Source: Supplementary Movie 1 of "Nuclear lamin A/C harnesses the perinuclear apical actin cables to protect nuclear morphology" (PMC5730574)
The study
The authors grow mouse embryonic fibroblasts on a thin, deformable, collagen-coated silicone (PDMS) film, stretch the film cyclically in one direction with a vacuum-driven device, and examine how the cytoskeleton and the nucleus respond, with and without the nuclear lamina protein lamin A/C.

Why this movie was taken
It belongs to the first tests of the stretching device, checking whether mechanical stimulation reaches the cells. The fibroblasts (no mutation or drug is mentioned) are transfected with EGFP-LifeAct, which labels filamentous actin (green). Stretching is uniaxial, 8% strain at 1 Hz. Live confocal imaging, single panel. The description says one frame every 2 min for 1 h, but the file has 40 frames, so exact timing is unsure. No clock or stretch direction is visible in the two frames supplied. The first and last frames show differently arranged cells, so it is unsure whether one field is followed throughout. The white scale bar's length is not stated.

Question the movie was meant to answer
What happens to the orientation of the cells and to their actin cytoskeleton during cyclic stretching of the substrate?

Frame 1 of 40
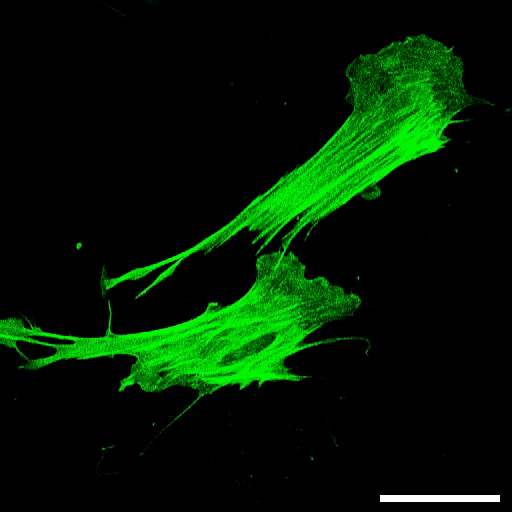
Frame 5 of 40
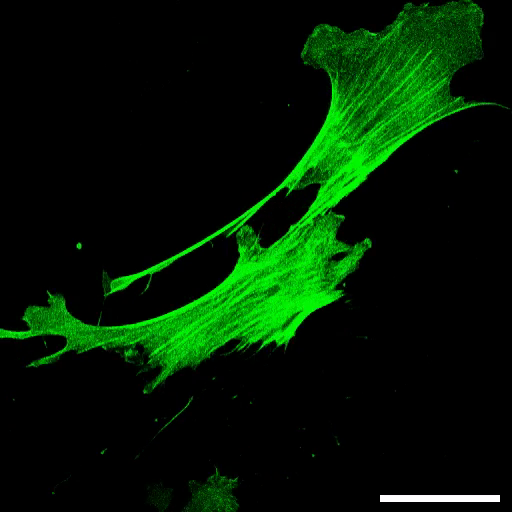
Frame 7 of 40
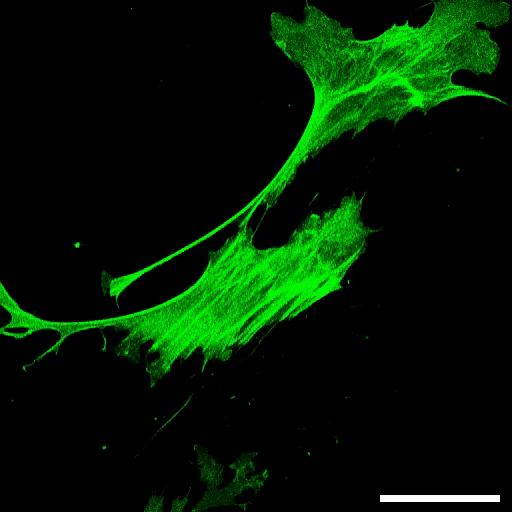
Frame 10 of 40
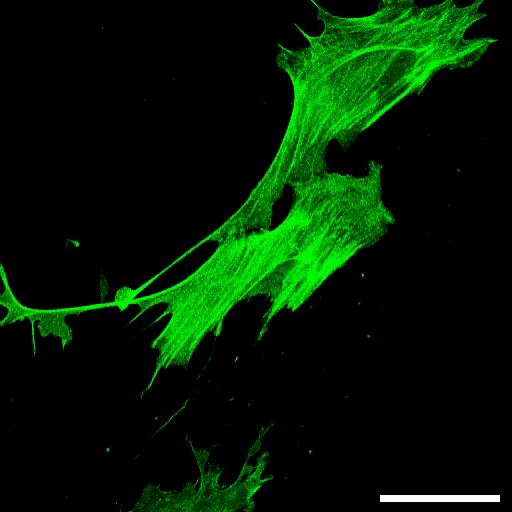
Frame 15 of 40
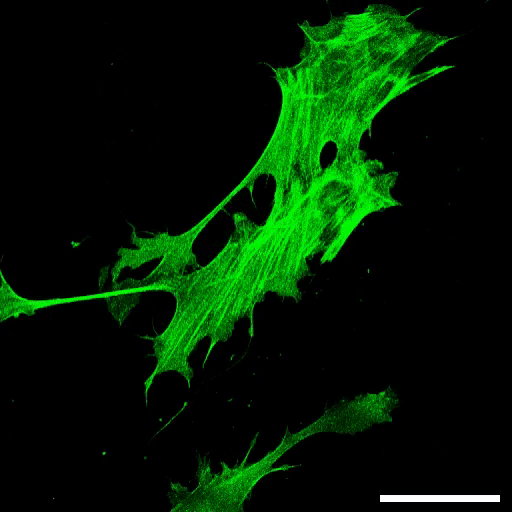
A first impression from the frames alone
The axis joining the two cells turns upright along with their stress fibres. Seen: the upper cell begins diagonally above and to one side of the lower cell and ends almost directly above it, joined by a bridge and a side cable. Both fibre sets therefore end broadly along the line joining the bodies. Inference: the pair may act as one tensile unit, so fibres could follow intercellular pull rather than, or as well as, substrate strain. Equally, both cells could be rearranging because of strain. This is a sharper confound than contact in general, because it predicts fibre angle from pair geometry.

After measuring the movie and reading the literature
Cell pair stacks upright; partner pull not needed
Two touching fibroblasts on a rhythmically stretched film end up stacked across the stretch with their actin cables upright, but a third cell also turned before it touched either of them, so this one movie gives no good reason to think that pull between the cells sets the cables' direction.

Tests that would settle the matter are missing: isolated cells, unstretched pairs, pairs at other angles and a cut bridge. This is one pair in one movie.

The first reader saw the line joining two fibroblasts swing upright together with their stress fibres. That is confirmed. The axis goes from 56 to 92 degrees from horizontal, upper-cell fibres from 41 to 102 and lower-cell fibres from 25 to 85. The stretch is horizontal (Fig. 1a). At the end "along the partner" and "across the stretch" differ by two degrees, so the final picture cannot choose between them.

Timing helps less than it first seemed. At half, 60% and 75% of their turns, 2 of 2 cells' fibres lead the axis, and the half-way order survives 6 of 6 segmentations. But at 25% and 40% the axis first crosses before the upper cell's fibres, and at 90% the lower cell's fibres lag. The plainest episode is in the upper cell: its fibres swing about 50 degrees within six frames while the axis moves about 12, and the axis then catches up as that cell moves 43 micrometres left. Raw fibre-axis correlations of 0.93-0.94 mean little when each series follows time at 0.91-0.95; after detrending, the upper cell keeps 0.56 and the lower cell has none.

The better comparison is the third cell. Until frame 30 a gap separates it from the lower cell, yet its fibres have already turned from about 50 to about 75-80 degrees. After touching, they lie near 91 while its joining axis to the lower cell is near 136. Against this, it dips to 68 just before contact and rises to about 90 after, it is weakly ordered and cut by the frame, and it is one cell.

The upper cell's final fibres are nearer the axis than the vertical in 10 of the last 10 frames; the lower cell's are in 0 of 10. A modest junctional effect is therefore not excluded.

The inference I prefer is individual strain avoidance with stacking as a by-product of migration; its cause was not tested here. Isolated epithelial cells turn across cyclic stretch without partners (PMC8292395), and work on separated fibroblasts already names contact as a likely influence (PMC3241701). The source paper shows this pair in Fig. 1a and population angles in Supplementary Fig. 1; Figs 3 and 4 and Supplementary Fig. 2 do not address pair geometry. What remains is a caution about an illustrative movie, not evidence of a paired tensile unit.

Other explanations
1) Pull along the joining axis mainly sets fibre angle (about 0.07). For: raw correlations 0.94 (upper) and 0.93 (lower); upper detrended 0.56; strands bridge the cells from frames 1-2. Against: every series also follows time at 0.91-0.95; lower detrended -0.08; third cell's fibres 45 deg off its own joining axis; both paired cells lead at 50-75%.
2) Strain turns the fibres and junctional pull modifies them (about 0.13). For: upper fibres end 12 deg past vertical and nearer the axis in 10 of the last 10 frames; bridges and cable persist. Against: lower fibres 0 of 10; upper fibres overshoot the axis too (+9.7 deg). Not excluded.
3) Unstimulated migration and shape change (about 0.05). For: large lamellae, no unstretched movie. Against: 3 of 3 cells converge on vertical, and the paper's populations shift the same way (Supplementary Fig. 1g-h).
4) Drift or splicing: rejected.

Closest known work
Nearest opened: PMC5730574 (source; passages and figures) reports this pair's turn but not its joining axis. PMC8292395 (passages opened): isolated NRK epithelial cells, chosen 'to avoid the complications of cell-cell mechanical interactions', turn transverse within 30 min; same turn without a partner, but different cell type, 15% strain, 0.4-0.5 Hz. PMC3241701 (passages opened): mainly separated fibroblasts re-orient; says cell density and cell-cell contacts most likely influence the response, which is the first reader's confound in general form, untested for pair geometry. PMC3810461 and PMC3933569: search openings only. What is left as new is only the measured joining-axis trace of one pair, which decides nothing by itself. Seven literature searches found no pair-axis test; that does not prove there is none.

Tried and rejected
A single halfway threshold as proof that fibres lead: rejected after other thresholds gave mixed order. Rate cross-correlation: upper peaks at 0.61, fibres leading by 6 frames, at the window edge; lower is ambiguous (0.45 with axis leading by 6, 0.34-0.35 with fibres leading by 2-4). Final angle as discriminator: predictions of 92 and 90 deg nearly coincide. Early frames as contact-free baseline: strands already bridge the pair. Counting frames nearer the axis than 90 deg over the whole movie (35 of 40 upper, 22 of 40 lower): uninformative early, because an axis below 90 is automatically nearer. A check returned a plot without numbers and was rerun in checks.

